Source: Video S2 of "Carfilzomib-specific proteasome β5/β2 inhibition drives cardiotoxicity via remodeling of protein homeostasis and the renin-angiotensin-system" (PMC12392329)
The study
The authors compare two myeloma drugs, bortezomib and carfilzomib, which block different proteasome subunits, and test what they do to heart muscle cell function, using videos taken before and after 1 h of treatment.

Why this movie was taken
It belongs to a before/after set for DMSO (solvent control), bortezomib and carfilzomib. It is probably the recording after 1 h in DMSO; if it is Video S3, it shows cells before bortezomib. Either way no proteasome inhibitor should be present. Cells are neonatal BALB/c mouse cardiomyocytes grown on laminin as a beating monolayer, 3-4 days after isolation. Single panel, grey transmitted-light image, no fluorescent marker. Red arrows are motion vectors computed by MATLAB software and drawn over the image; they show local movement. The original recordings were 10 s at 60 frames per second; playback speed is not stated, and no clock or scale bar is printed.

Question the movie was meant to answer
How do the cells in the monolayer move over time, where, in which directions and how strongly?

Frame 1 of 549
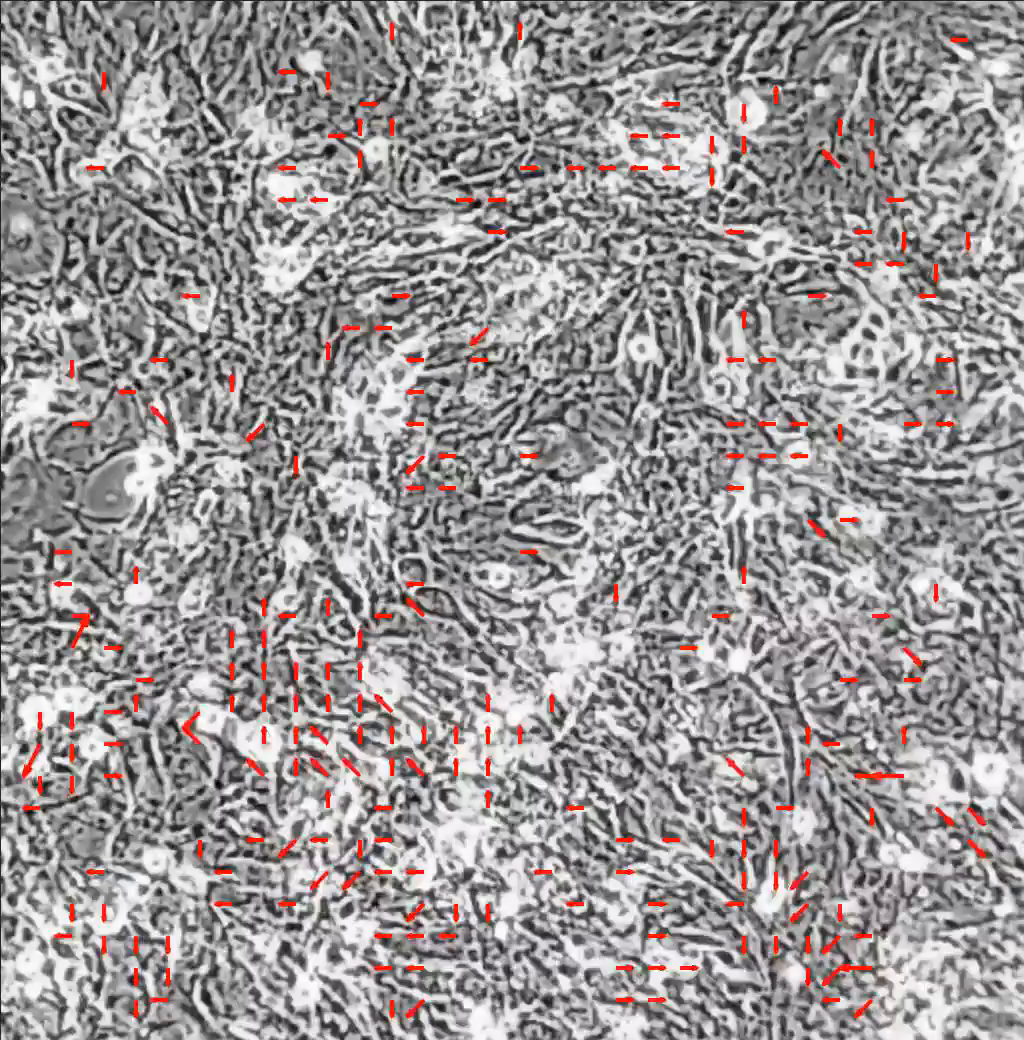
A confluent sheet of neonatal mouse heart muscle cells is acting as a small piece of myocardium on laminin. In such cultures, an action potential spreads through gap junctions, calcium enters and triggers further release from the sarcoplasmic reticulum, and myosin pulls on actin in the sarcomeres. Adhesions to neighbours and laminin transmit that force, so a shortening cell drags and stretches others; calcium reuptake then lets the sheet recoil. The proteasome clears damaged and surplus proteins, including contractile ones, and the study asks whether blocking it disturbs beating. This recording should be an inhibitor-free reference.

The sheet is dense, with elongated cells running in locally aligned bundles that change direction across the field, so shortening should pull along many axes. A few broad, smooth cells with visible nuclei are probably fibroblasts or other non-muscle cells, and the bright rounded ones are probably loosely attached or dying.

Motion is weak and patchy now: most vectors are short, and many areas have none. Below the broad cells, one neighbouring group moves together in nearly one direction, which suggests mechanical coupling, while other patches move differently. One frame cannot tell early contraction from relaxation or residual motion between beats.

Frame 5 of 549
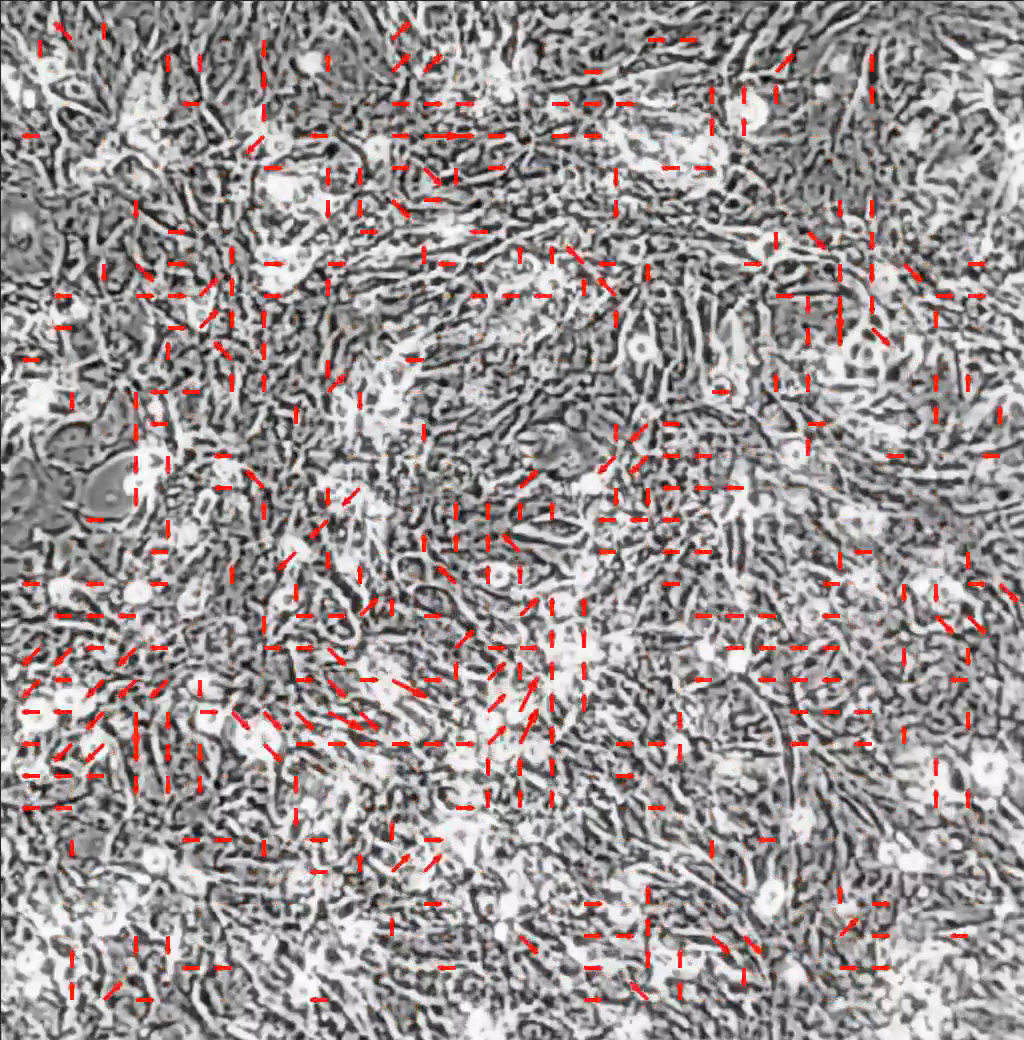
The sheet is passing through one pulse of movement, most likely re-lengthening after a contraction that peaked about when the recording began. Movement spreads through most of the monolayer just after the previous frame, then weakens. If recording speed is preserved this takes less than 0.1 s, far too fast for crawling. A gradual rise and fall suits calcium removal, cross-bridge detachment and elastic recoil better than the abrupt start of triggered shortening, though so few frames cannot settle it.

In the lower centre, neighbours move away from one another, as they would if a strongly shortened patch were letting go. Farther along the lower sheet, away from the broad cells, neighbours instead close briefly on a shared spot, probably tissue that had been stretched and is now springing back. Neighbours do not all turn together: aligned cells below and inward of the broad cells first move back toward them, then turn away, while cells beside them move roughly as before. Drag from neighbours that recoil on a different schedule could cause that, so one group's turn does not prove a new activation of its own.

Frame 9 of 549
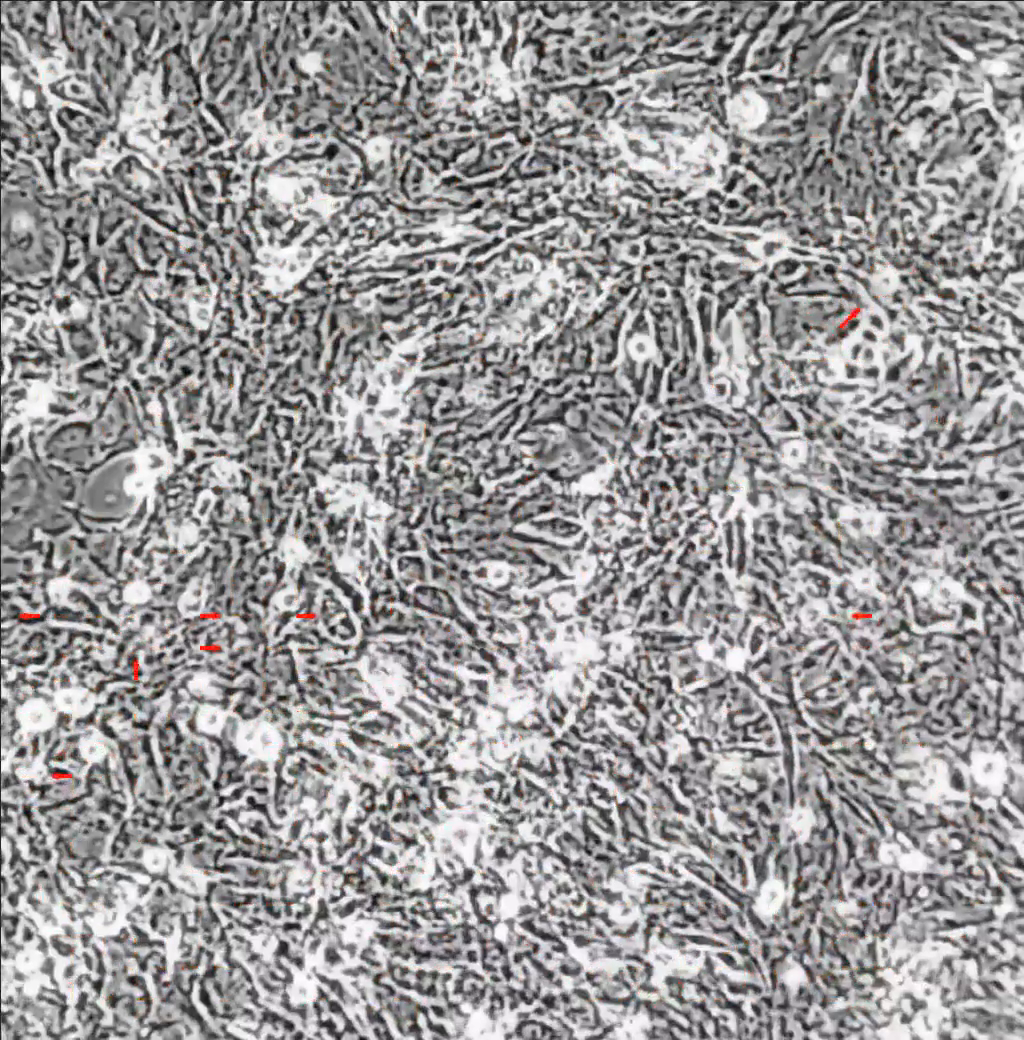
The sheet is finishing its recoil and coming almost to rest. Motion fades across the whole monolayer, until only a few isolated short vectors remain, mostly below the broad cells. The main groups there slow without a second broad reversal. The bundle that had reversed keeps moving outward while a neighbouring group moves the opposite way, so the cells between them are probably re-lengthening after shortening. This pattern strengthens the earlier reading of relaxation.

Underneath, SERCA is probably pumping calcium back into the sarcoplasmic reticulum, cross-bridges are detaching, and stretched titin, adhesions and neighbours are returning stored elastic energy. The decline takes about 0.07 s if the recording rate is preserved. The last moving patches may relax later, or be dragged further by neighbours.

Stillness alone could also mean a held contraction, since the vectors appear to track movement rather than tension, and very slow lengthening could go undetected. A fresh pulse starting from this quiet state would favour rest.

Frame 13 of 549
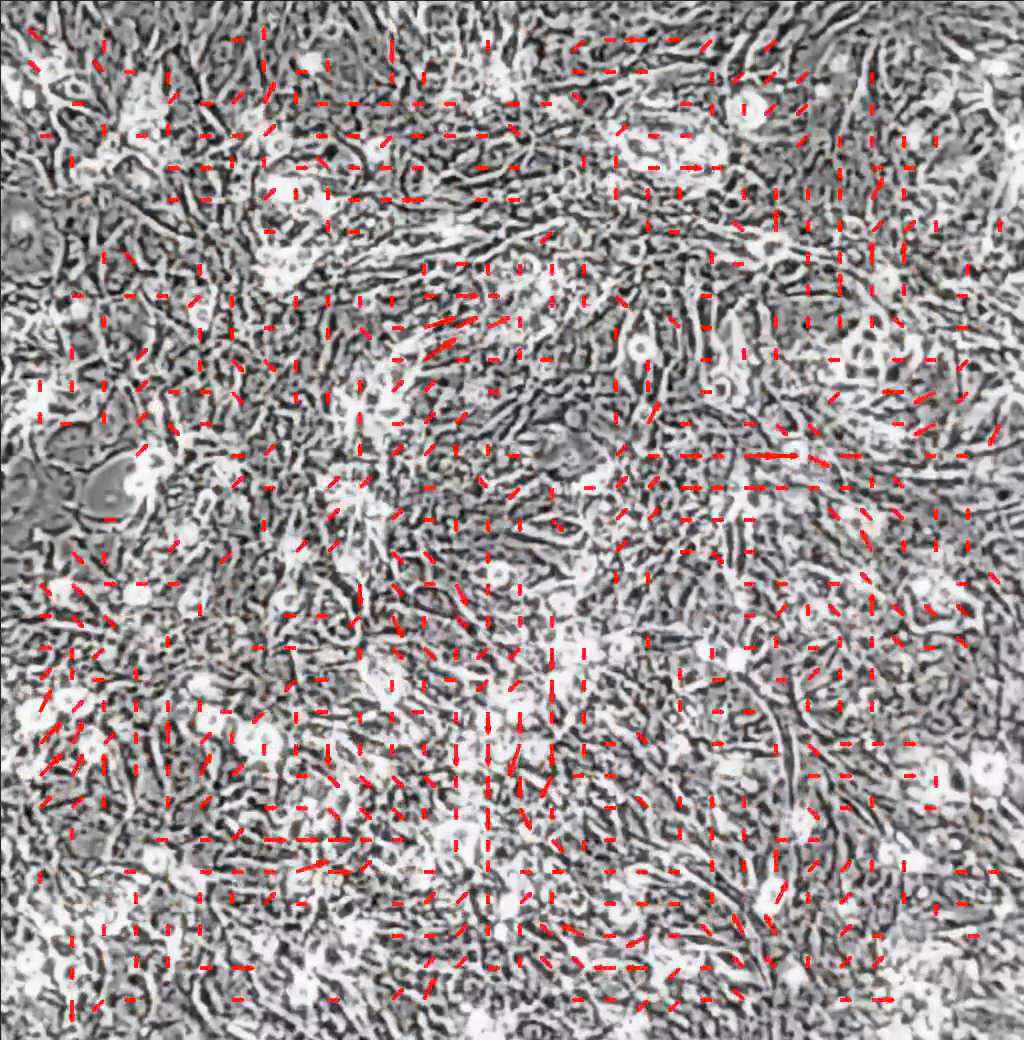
The monolayer has left its quiet state and is shortening, most simply because a fresh action potential has arrived. Almost nothing moves just after the previous frame; then several separate patches start together, and almost the whole sheet is moving about 0.03 s later if recording speed is preserved. So rapid a recruitment fits electrical spread through gap junctions, with calcium release engaging cross-bridges almost everywhere, though no travelling front is resolved. The vectors compare positions about four frames apart, so they blur timing by some hundredths of a second.

Across the sheet, cells now move nearly opposite to their directions in the opening pulse. In the lower centre, where neighbours had been spreading apart, they now close on a shared focus, probably a strongly shortening patch. The spot farther along the lower sheet, which had been closing, is now pulled open. This reversal, together with a start from rest that is more abrupt than the opening pulse, supports re-lengthening then and shortening now. It also shows that stronger or better aligned cells stretch weaker neighbours while they shorten.

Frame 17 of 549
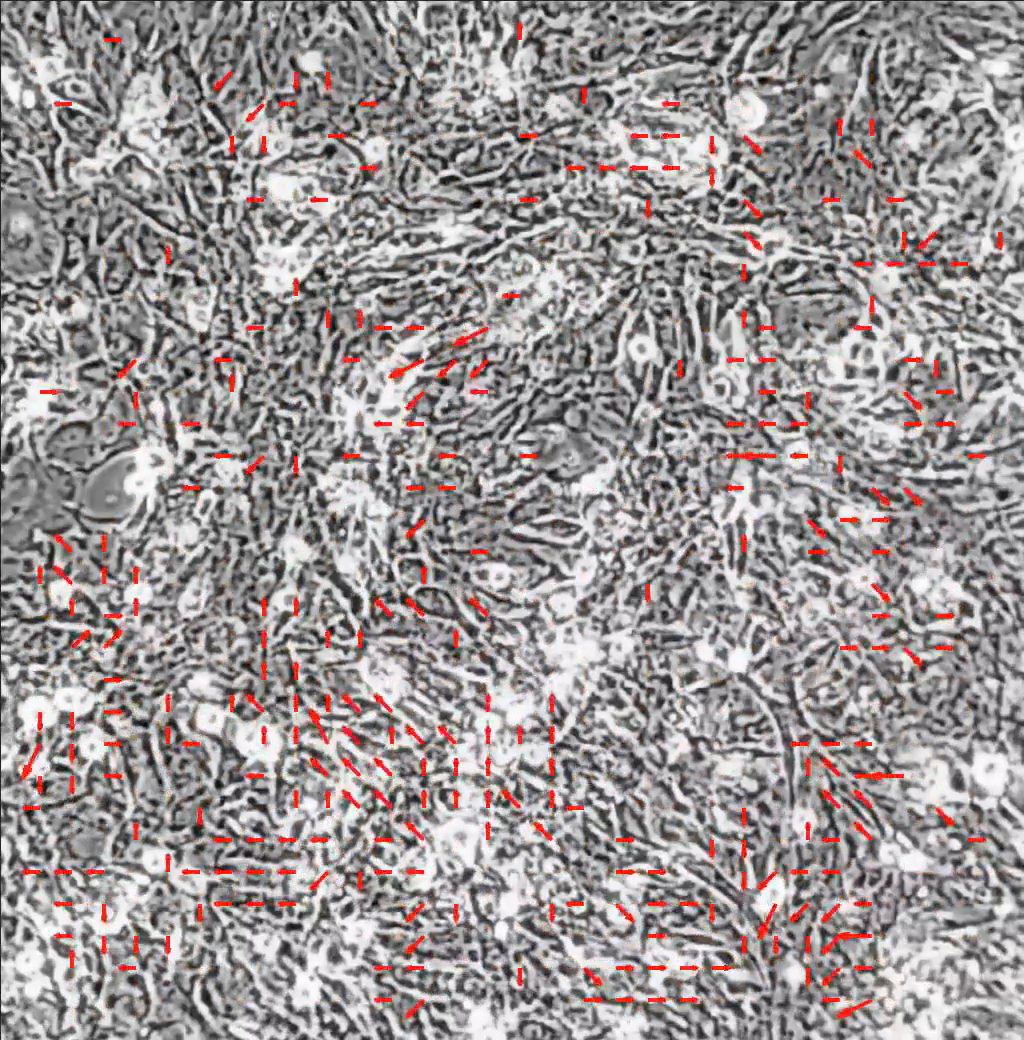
The sheet has reached peak shortening and is starting to re-lengthen. Just after the previous frame, the bundles pull further inward. Most then slow almost to a stop, and by now several groups move back: those in the lower sheet that had drawn toward the shared focus, and the bundle above its centre. If recording speed is preserved, this takes about 0.07 s. The brief lull is probably the turning point, when SERCA and other calcium removal let cross-bridges detach faster than they form and stored elastic energy begins to push cells back.

The turn is staggered. A bundle below the broad cells keeps pulling strongly while its neighbours slow, and some cells on its inner side are among the first to reverse. Later activation, or dragging by stronger neighbours, could explain that.

The cells are now returning in nearly the same directions as in the opening pulse, which supports reading that pulse as the end of the previous beat. One beat then consists of a fast inward burst, a lull at peak shortening and a return, with no need for two beats in quick succession.

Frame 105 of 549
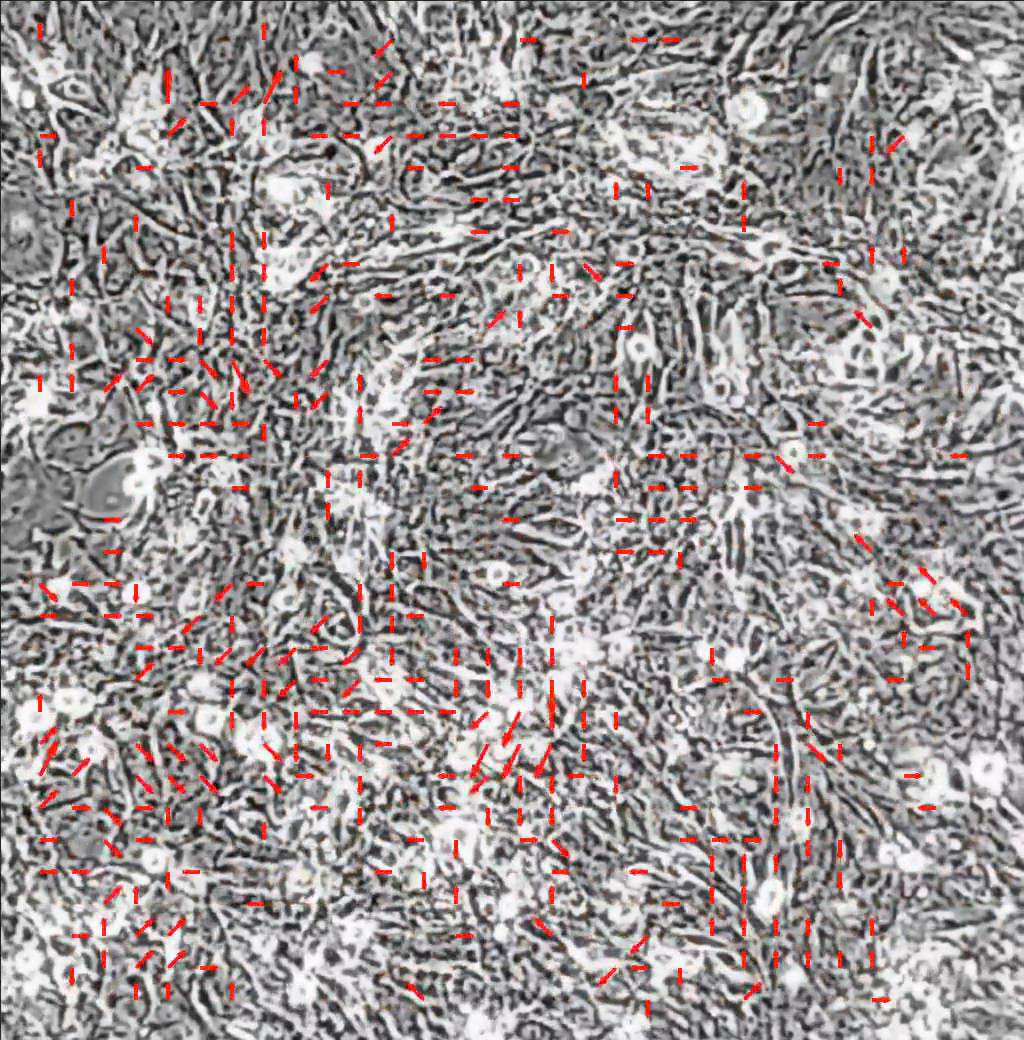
The monolayer is beating in a steady rhythm and, after a brief, almost complete standstill, is at the very start of another shortening. The same order of movements recurs just under every 16 frames: rest, a burst across most of the sheet, a lull, a second burst, then fading. At the original rate this is about 0.26 s, or 3.8 cycles per second, brisk but plausible for mouse cells.

Cells in the lower centre close in during the first burst and move back in the second, so the lull is peak shortening, between calcium-driven contraction and recoil. The first burst is also the faster one, as expected of triggered calcium release compared with calcium removal.

Two neighbouring groups below the broad cells behave differently. One bundle is first drawn slightly away from the broad cells, then pulls back toward them late in the burst, as if stretched by earlier neighbours before it shortens. Cells on its inner side shorten early, overshoot their resting place as they return, and then turn back, probably dragged by the bundle while it is still short.

The same groups move in every beat. The whole field, still cells included, shifts very slowly and uniformly, which is not tissue movement. No detachment is visible, suggesting stable coupling and adhesion, as expected without inhibitor.

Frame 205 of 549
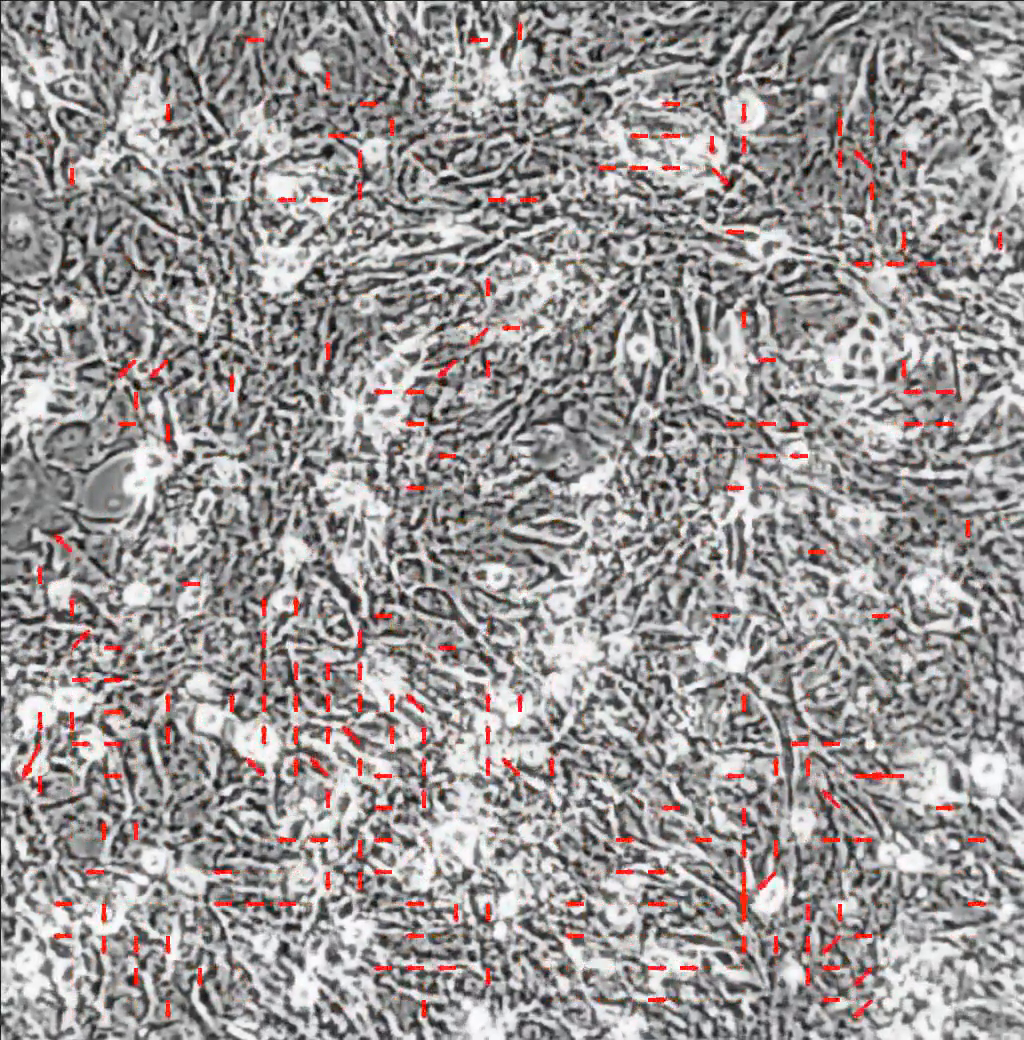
The monolayer is still beating to the same rhythm about six beats later, and is now near peak shortening, where contraction gives way to re-lengthening. Motion dies to a few patches, spreads through the sheet, wanes into this lull, and the cycle still takes about 16 frames. One beat earlier, at the same phase, almost the same cells moved the same way. Such repetition suggests one stable pacemaker region entraining the others through gap junctions, with similar calcium release and reuptake each beat, although no origin is visible.

The turn remains staggered. Cells toward the lower centre have already reversed, while the bundle below the broad cells was among the last to pull strongly. Because this lag recurs, it probably reflects fixed local differences in activation, cell alignment or load, not random irregularity.

No skipped beat or detachment is evident, consistent with an inhibitor-free sheet, though these few seconds cannot exclude rarer faults.

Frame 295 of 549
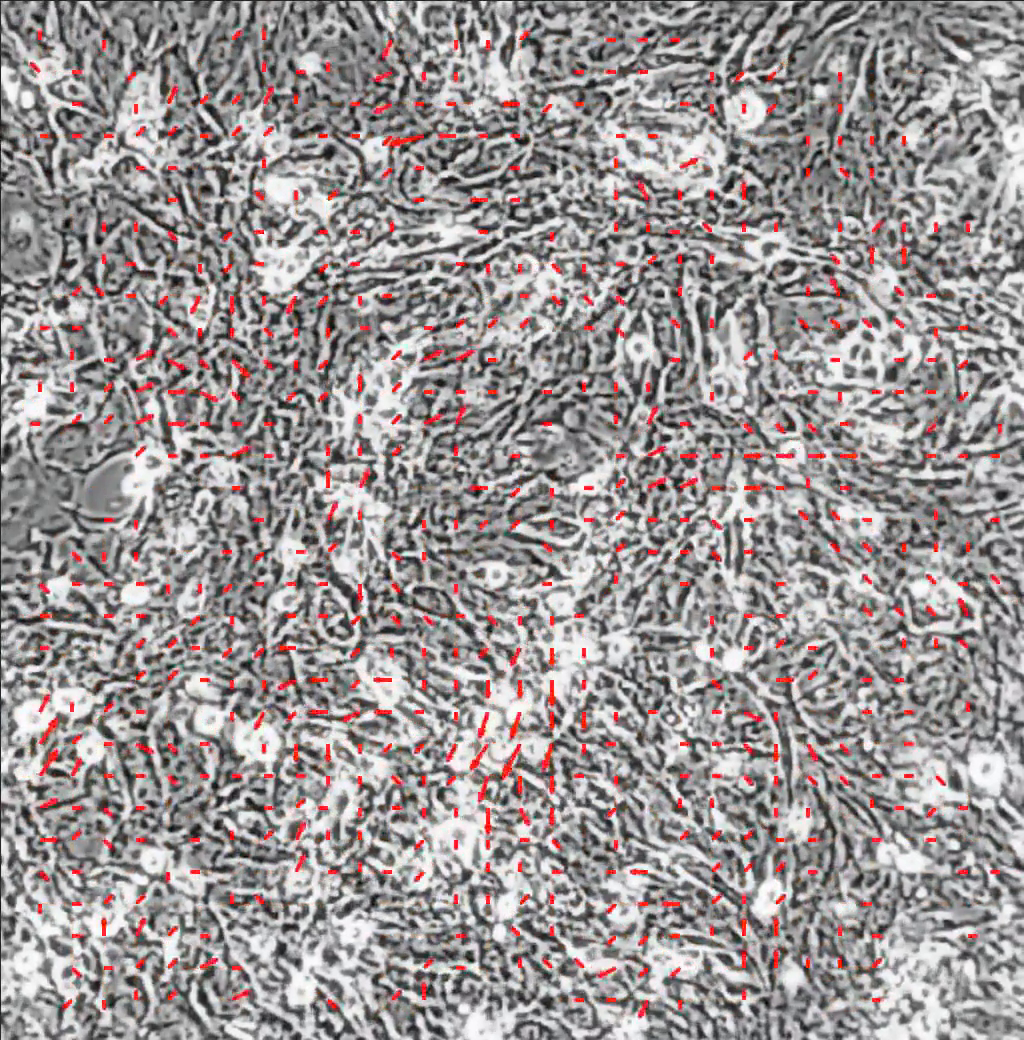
The monolayer is beginning to shorten again from rest, with no clear change in rhythm since the last note. Cells are almost motionless just beforehand, then small movements appear across nearly the whole sheet within about 0.03 s at the original rate. Cells in the lower centre take the same direction as one beat earlier.

Each beat is asymmetric. Most of the shortening is done in about 0.05 s, whereas re-lengthening takes about twice as long and ends at different times in different patches. That fits rapid electrical recruitment and calcium release, followed by slower calcium removal and elastic recoil.

The bundle below the broad cells is late in both phases, rising about 0.03 s after the lower centre and returning about as late. At the start of each beat it is first drawn the wrong way, by about a fifth of its later pull, so earlier neighbours probably stretch it before it shortens. It still pulls while most neighbours pause, then re-lengthens as they quieten, and cells on its two sides move apart. The extra turn of the cells on its inner side is best read as passive pulling by this late bundle, making a double contraction less likely. Whether late activation or heavier load delays the bundle remains unresolved.

